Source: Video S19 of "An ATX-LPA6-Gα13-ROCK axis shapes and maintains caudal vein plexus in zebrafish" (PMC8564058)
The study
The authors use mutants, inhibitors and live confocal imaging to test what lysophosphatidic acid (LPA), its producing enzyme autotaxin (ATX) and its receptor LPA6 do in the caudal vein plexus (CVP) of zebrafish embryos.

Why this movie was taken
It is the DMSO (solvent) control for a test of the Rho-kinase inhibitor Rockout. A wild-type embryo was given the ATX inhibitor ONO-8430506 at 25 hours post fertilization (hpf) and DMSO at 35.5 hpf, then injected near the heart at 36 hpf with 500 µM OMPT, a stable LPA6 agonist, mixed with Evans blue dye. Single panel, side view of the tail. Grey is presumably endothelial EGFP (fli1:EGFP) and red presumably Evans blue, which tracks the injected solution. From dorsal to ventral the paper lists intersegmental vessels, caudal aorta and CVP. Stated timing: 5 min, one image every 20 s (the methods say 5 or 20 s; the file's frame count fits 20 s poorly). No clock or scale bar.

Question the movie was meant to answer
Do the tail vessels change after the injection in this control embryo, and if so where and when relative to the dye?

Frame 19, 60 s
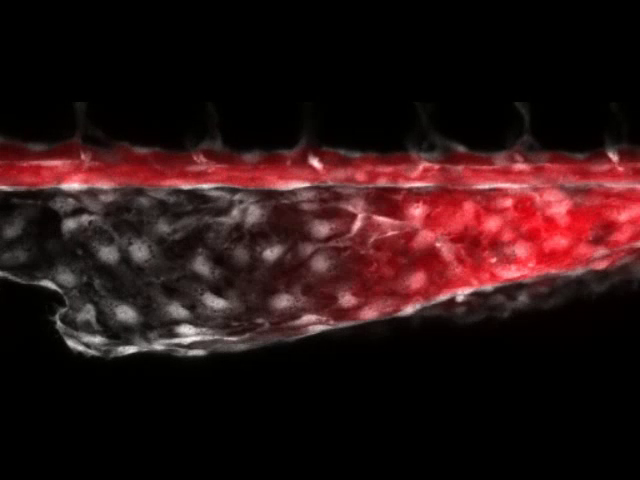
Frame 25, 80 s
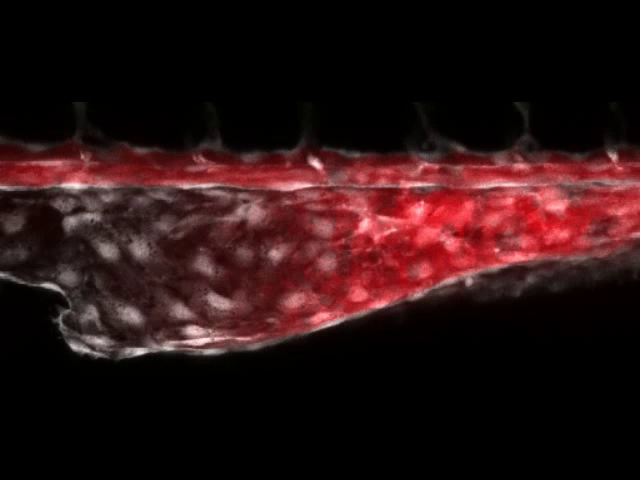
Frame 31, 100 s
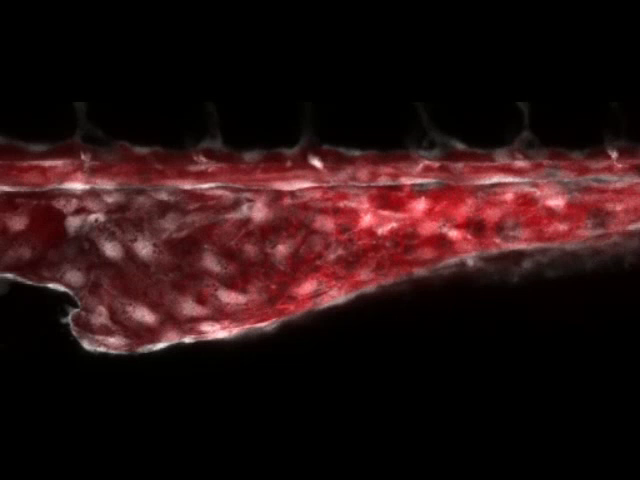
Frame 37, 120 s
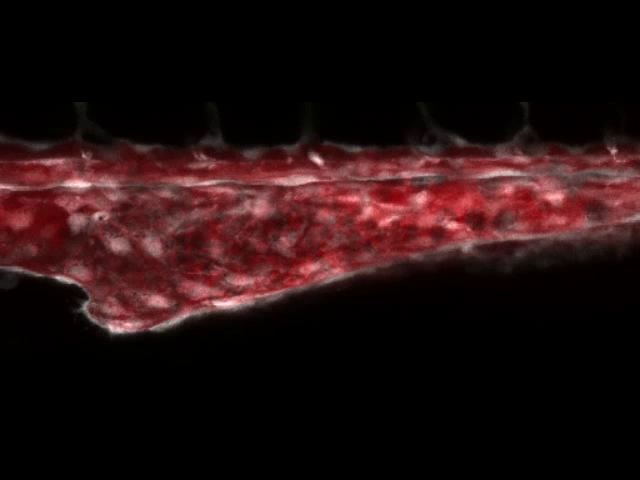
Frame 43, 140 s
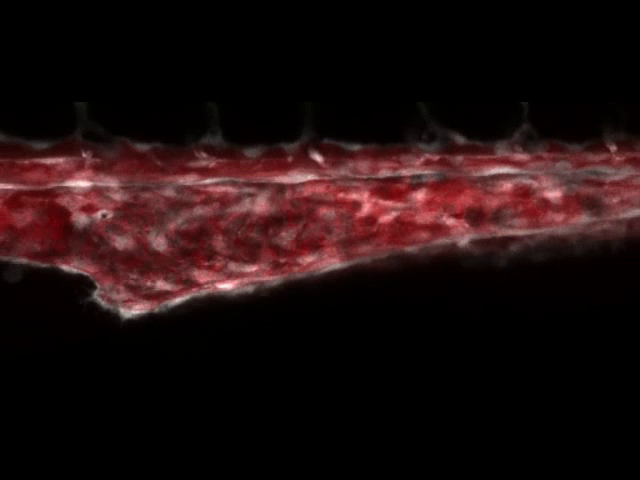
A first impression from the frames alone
Narrowing travels tail to trunk, 20-40 s behind the dye. Seen: the ventral wall begins to rise at the tail end in the image shown from just after 40 s. The rise is clear there and near the struts one image later, then reaches mid-plexus and the deep plexus. The aorta, ISV bases and mid-depth cells move much less than the ventral wall. Each region slows in the same order. Inference: the venous endothelium responds locally to OMPT with a short, repeatable delay, and the order follows the flow path. LPA6-Rho-Rho-kinase tension fits. A mechanical pull passed from cell to cell, or a falling pressure, could give a similar sequence.

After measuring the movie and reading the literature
Tail vein narrowing follows the injected drug
In a zebrafish embryo given a drug that makes vessels contract, the tail vein narrows first at the tail end and then towards the trunk, roughly half a minute after the dye injected with the drug reaches each stretch.

Not tested, first: no movie applies OMPT to one region, dye arrival and position run together in every movie, and the matched vehicle and receptor-mutant movies were seen only as panels of Figure 6A and D.

The caudal vein of this control embryo narrows in order from tail to trunk. The file holds 16 images, one per 20 s. Dye fills the aorta and the tail end of the vein at frames 8-13; the ventral wall then rises at the tail, next at mid-plexus, last at the deep trunkward corner. Half-rise runs from image 4.7 to 6.7, dye onset from 1.2 to 4.1. The wall follows the dye in 20 of 20 usable columns, and 18 of 20 lags are 20-40 s at a middle dye cutoff; the median is 27-40 s over three cutoffs. A tracer-free outer edge agrees. Dorsal structures stay within 0.4 px, and mid-depth cells rise about half as far as the wall.

The order recurs in S16, S17 and, small and slow, in S20 with Rockout: 4 of 4 embryos where OMPT and dye could be watched entering an enlarged vein. S13 vehicle, with a differently shaped vein, shows a small rise in all columns together. S14 cannot be tested.

Results against the first reader: the delay is not repeatable. At the same cutoff it is 36 s here, 17 s in S16 and 65 s under Rockout; in S16 the wall even leads the dye in 4 of 16 columns at the highest cutoff. Ordered slowing is moderate here and absent in S16 and S17.

Local contraction as the agonist arrives fits best (about 0.75), because onset shifts with dye arrival between embryos and Rockout weakens the rise. Cause and cell mechanism are inferred, and the order itself is not shown to need LPA6 or Rho-kinase. A global pressure fall fits poorly, since the trunkward wall was still or slightly bulged while the tail narrowed. A passed-on pull remains possible: the wall front is as fast as or faster than the dye in S19 and S16, but not clearly in S17 and not under Rockout.

The nearest paper is the source itself, which says the CVP fills gradually and shrinks as soon as OMPT arrives, and shows the sequence in Figure 6B, C and G. New here is only the order in words and a lag per position, including that most lags in this embryo exceed the paper's 'within 20 s'. An ordinary detail of a published response.

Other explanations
1. Pull or signal passed from cell to cell as a substantial part: about 0.15. For: the narrowing front is at least as fast as the dye front in S19 (9.9 against 9.8, 8.5, 7.3 px/s for cutoffs 10, 20, 40) and faster in S16 (9.1 against 7.7, 7.4, 6.2), and lags shorten trunkward in S16 and with higher cutoffs in S19. Against: in S17 the fronts are 8.2 against 8.5, 7.3, 7.2; under Rockout the wall front is slower than the dye (2.9 against 6.1-3.5) (all), as weakened contraction would also give. The dye front flattens as it goes, and tail narrowing pushes blood forward, so speeds alone cannot decide.

2. Global fall in vein pressure as main cause of the order: about 0.07. Against: it should act along the whole vein almost at once (established knowledge), but the trunkward wall was still or bulged 1-3 px here while the tail narrowed; S17 bulged up to 4 px, S20 6-7 px. S16 also sagged 8-10 px, but this began before dye arrived, so it is not counted. For: the paper reports aorta constriction, so lower inflow may deepen the collapse.

3. Injection volume, dye, drift, focus or display: about 0.03 together. S13 vehicle (n=1, no ATX inhibitor, different vein shape) rises 7-13 px in all four column groups together at image 3, relaxing to 2-7 px soon after and ending at 5-10 px, so a small non-OMPT movement does exist. Figure 6A shows no collapse. Dorsal strip <=0.4 px; two wall measures agree.

4. Thin tail narrows first regardless of arrival: a minor part of the rest. Position and arrival are confounded inside each movie; only the shift between embryos speaks against it.

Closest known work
PMC8564058 (source paper, opened): same movie, same response, same arrival-then-constriction reading, with receptor-mutant and Rockout tests. Left over here: the order along the vein put in words, and a lag per position.
PMC6389983 (opened in part): intravenous LPA gives a transient blood pressure rise in mice, reduced by a Rho-kinase inhibitor and in LPA4 and LPA6 knockouts; arterial pressure is recorded, and the passages read give no spatial sequence along a vein.
PMC12848307 (opened in part): endothelial actomyosin narrows zebrafish vessels during development, with circumferential actin also in the CVP; no agonist front in the passages read.

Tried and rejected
First wall trace failed on a misplaced seed, redone. Tracing fails at x=222 in S19 and x<220 in S16 (tracer switched between two wall lines); excluded in a check, where raw a check values for S16 (e.g. wall speed 160 px/s, lag -143 s) are replaced. S17's image is cut off at the bottom, which hides early bulging at x about 160-220. A dorsal strip including the aorta gave a false 7 px drift in S19; the strip above it gave <=0.4 px. The same drift check failed in S17's left half (up to 18 px, right half <=1 px late on) where bright ISVs change shape, and gave single registration jumps in S16; so drift is excluded best in S19 and S20. Septum argmax heights were too noisy to use. 'Each region slows in the same order' was not reproduced in S16 or S17. A constant delay was rejected. Partial correlation gave no separation of dye from position in the 20 s movies.

